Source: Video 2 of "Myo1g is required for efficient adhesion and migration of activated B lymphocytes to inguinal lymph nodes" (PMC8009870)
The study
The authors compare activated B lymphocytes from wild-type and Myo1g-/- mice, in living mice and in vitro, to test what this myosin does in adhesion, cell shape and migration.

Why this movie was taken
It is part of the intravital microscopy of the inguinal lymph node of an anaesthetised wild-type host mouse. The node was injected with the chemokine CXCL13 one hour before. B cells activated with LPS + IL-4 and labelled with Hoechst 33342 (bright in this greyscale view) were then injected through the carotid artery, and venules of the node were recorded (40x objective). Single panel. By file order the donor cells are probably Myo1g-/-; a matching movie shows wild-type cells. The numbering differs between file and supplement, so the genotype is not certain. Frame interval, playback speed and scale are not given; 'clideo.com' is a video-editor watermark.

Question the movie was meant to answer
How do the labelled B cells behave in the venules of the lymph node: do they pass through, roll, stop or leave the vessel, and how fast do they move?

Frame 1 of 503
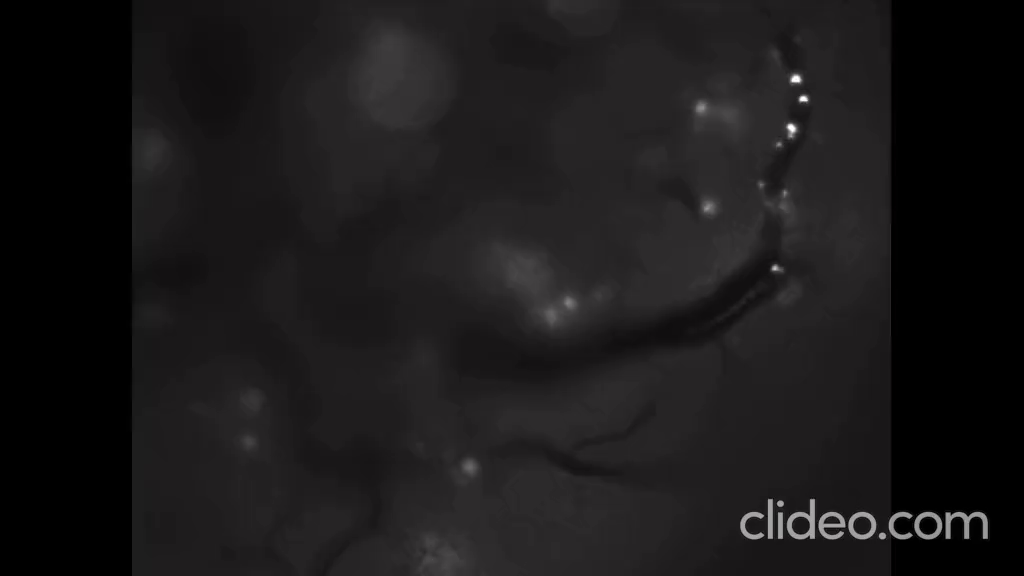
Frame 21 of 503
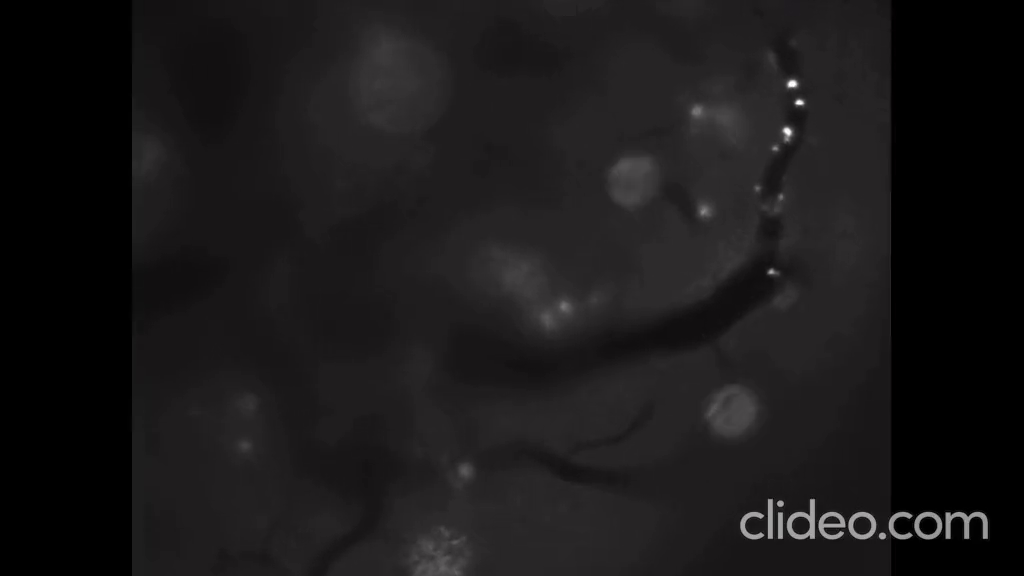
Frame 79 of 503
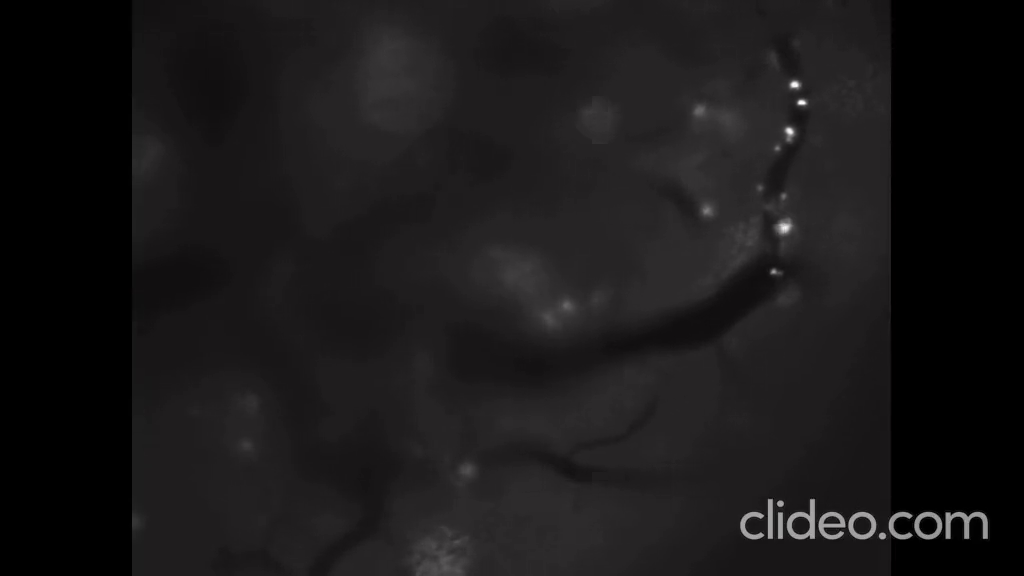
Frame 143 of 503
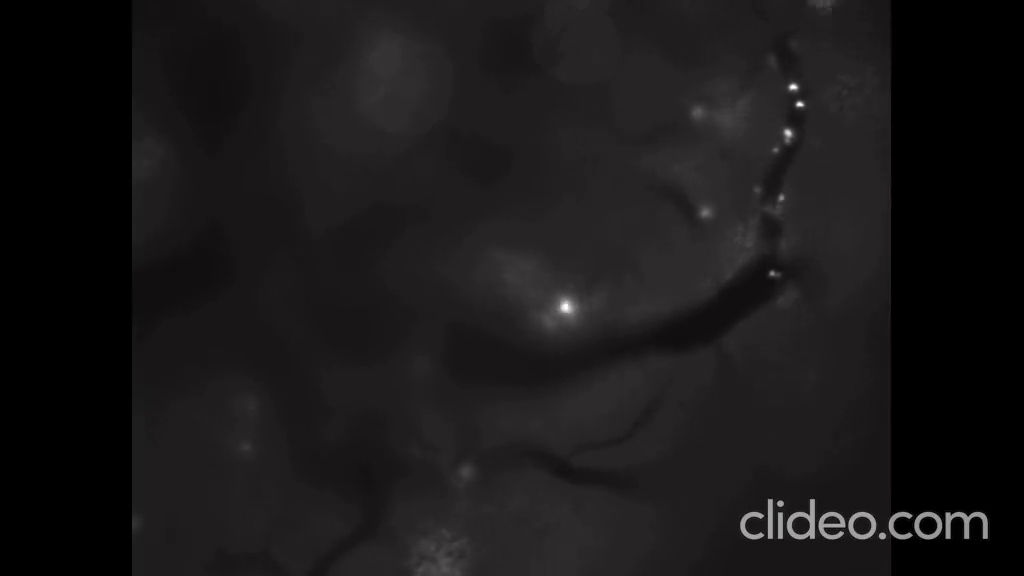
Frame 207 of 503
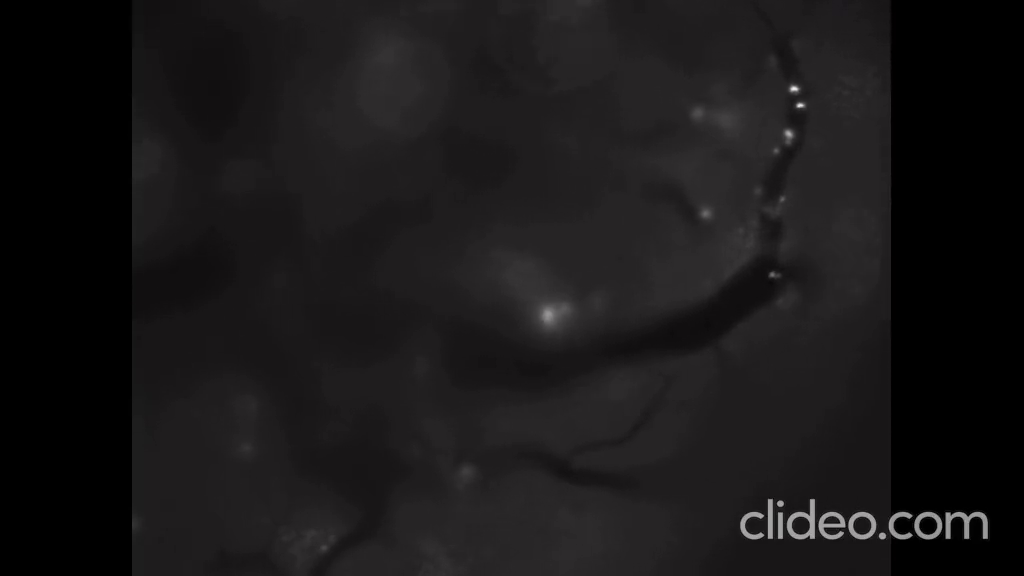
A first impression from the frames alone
Residents are much smaller than arriving cells in the same vessel and dim with time. In the narrow venule, where focus is similar, newcomers (for example at 115, 158, 416 and 488) give a spot clearly larger and brighter than most residents, some of which are tiny points. The residents fade steadily. The donors are activated blasts, so whole nuclei should be large. The tiny points could be fragments of dying cells, condensed nuclei, platelets or host leukocytes that took up leaked Hoechst, or nuclei partly out of the focal slice. If many are not whole B cells, counting them as adherent cells would inflate the adhesion estimate. The fading fits bleaching, but dye export by living cells is another option.

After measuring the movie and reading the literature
Several stuck spots are smaller than arriving cells
In one film of a lymph node vessel, all seven tracked stuck spots faded and those that could be measured were mostly narrower than labelled cells arriving in the same stretch; some may be cell fragments or weakly stained host cells, but the film cannot say what they are or why they fade.

What cannot be tested comes first. The film has no dark interval, death marker, host marker or scale, so the cause of fading and the identity of the spots are untested. One measurement also goes against simple bleaching: in the companion film two bright residents kept their brightness while two dim wall spots lost 30-38%.

Seen: in this film 7 of 7 tracked residents dim, by 39-64% of peak. Newcomers do not dim significantly (70 observations, repeated within cells), although three sightings at frames 340-380 were weaker. Since all donors share the staining age, lamp failure and general dye loss are unlikely. Inferred: light dose is the likeliest cause, now put at 65%. Uneven rates, a late plateau in D and E, a refocus near frames 300-322 and the companion film all weaken it.

Seen: newcomers clip at white, so they look too large. With a clipping-resistant width, newcomer frames close to the resident were still wider in 20 of 21 for A, 15 of 16 for B, 17 of 17 for D, 25 of 25 for F, and 19 of 26 for the unresolved junction double. E was unmeasurable and C was not compared. These are frames, not cells. A censored fit, however, gives A about the width of a late arrested newcomer, so I call A undecided. D and F differ more clearly: 5.3 and 5.8 px against 9.7 and 9.3. Dimming narrows A and B by only about 0.6 px in this measure, and defocus widens spots, so neither explains D and F well. In the companion film the bright residents were not narrower than a rolling cell; the gap therefore did not repeat in the one comparable movie.

The single most informative event is at the junction: two points about 5 px wide separate from 7.7 to 17.3 px, and one leaves along the large vessel. That one object was on the luminal side and detachable. A fragment, condensed nucleus or dim host cell would all fit.

The paper counts adherent cells in ImageJ and plots them in Figure 1g. I found no size or viability criterion, but whether these spots were counted is unknown, so inflated adhesion is a fair concern, not a result. Dye redistribution and Hoechst-positive nuclear fragments are known. What remains new is a small measurement caution in one film. Donor cytoplasmic label, host CD45, a death marker and a dark interval would settle it.

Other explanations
Clipping alone: explains part of the contrast; does not explain D 17 of 17 or F 25 of 25 frames. About 15% as full explanation. 
Newcomers blurred by motion or by mid-lumen depth: would widen newcomers; the sharpest segment minima (6.6-7.5 px at 70/140) come close to A but not B or D. About 20% as main cause for A, 10% for D and F. 
Nuclei partly out of the focal slice: instrument is an upright Axioscope 40x/0.75, taken to be widefield; defocus widens spots. Under 5%. 
Lamp dimming or display rescaling: newcomers not significantly dimmer overall; under 5%, the dim sightings at 340-380 noted. 
Dye export or loss that is faster in residents: fits MOESM2's unequal fading as well as or better than bleaching; about 15%. Hoechst 33342 is a transporter substrate (abstracts only). Focus drift: contributes to the steps, about 15% as main cause. 
Leaked dye in host cells, or autofluorescent wall structures: compatible with dim fixed spots here and in MOESM2. The one detached junction point argues against a fixed tissue structure only for that object. 
Platelets: no nucleus, weak Hoechst target (established knowledge); less likely.

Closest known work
Nearest in setting: PMC8009870 (opened), the source: same movies and adhesion counts, no test of spot size or fading. 
Nearest in principle: PMC2001896 (opened in passages), Hoechst 33342 moves from bright to dim cells during tumour digestion; same caution about label identity, not in vessels. 
PMC2246513 (opened in passages): Hoechst 33342 stably bound for at least 2 h in tumour cells; argues against rapid spontaneous loss, different cells. 
PMC4246133 (opened in passages): UV bleaching of the related dye Hoechst 33258, in vitro. 
PMC8184882 (opened in passages): Hoechst reading of nuclear condensation and fragmentation, cultured cells. 
PMC5732150 (opened in passages): same group's homing assay with CFSE plus B220, which identifies donor cells; no intravital spots. 
PMC9715433 (opened; no match for bleaching or debris terms): HEV imaging of T and B cells. 
What is left as new: only the measured size and fading comparison for these particular spots, and one detachment event.

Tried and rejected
Raw half-maximum areas: biased by clipping. Rolling-median subtraction gave jitter residuals at residents, dropped. A single shared decay constant: not upheld. My earlier claim that MOESM2 shows no fading: wrong, dim spots fade there. My earlier claim that A is simply the size of a newcomer: narrowed after the same-place test, 20 of 21 frames wider. In MOESM2, w1 and w3 tracks drift or jump and were not counted; the two tissue cells are clipped; frames advance about every fifth frame, so its dose is unknown. MOESM2 resident P vanishes near frame 305 as a rolling cell appears; its width (10-12 px) is not below the roller's (about 9 px), but continuity was not tracked. Micrometre sizes: no scale. F doubling near frame 491: passing cells interfere, not interpreted.

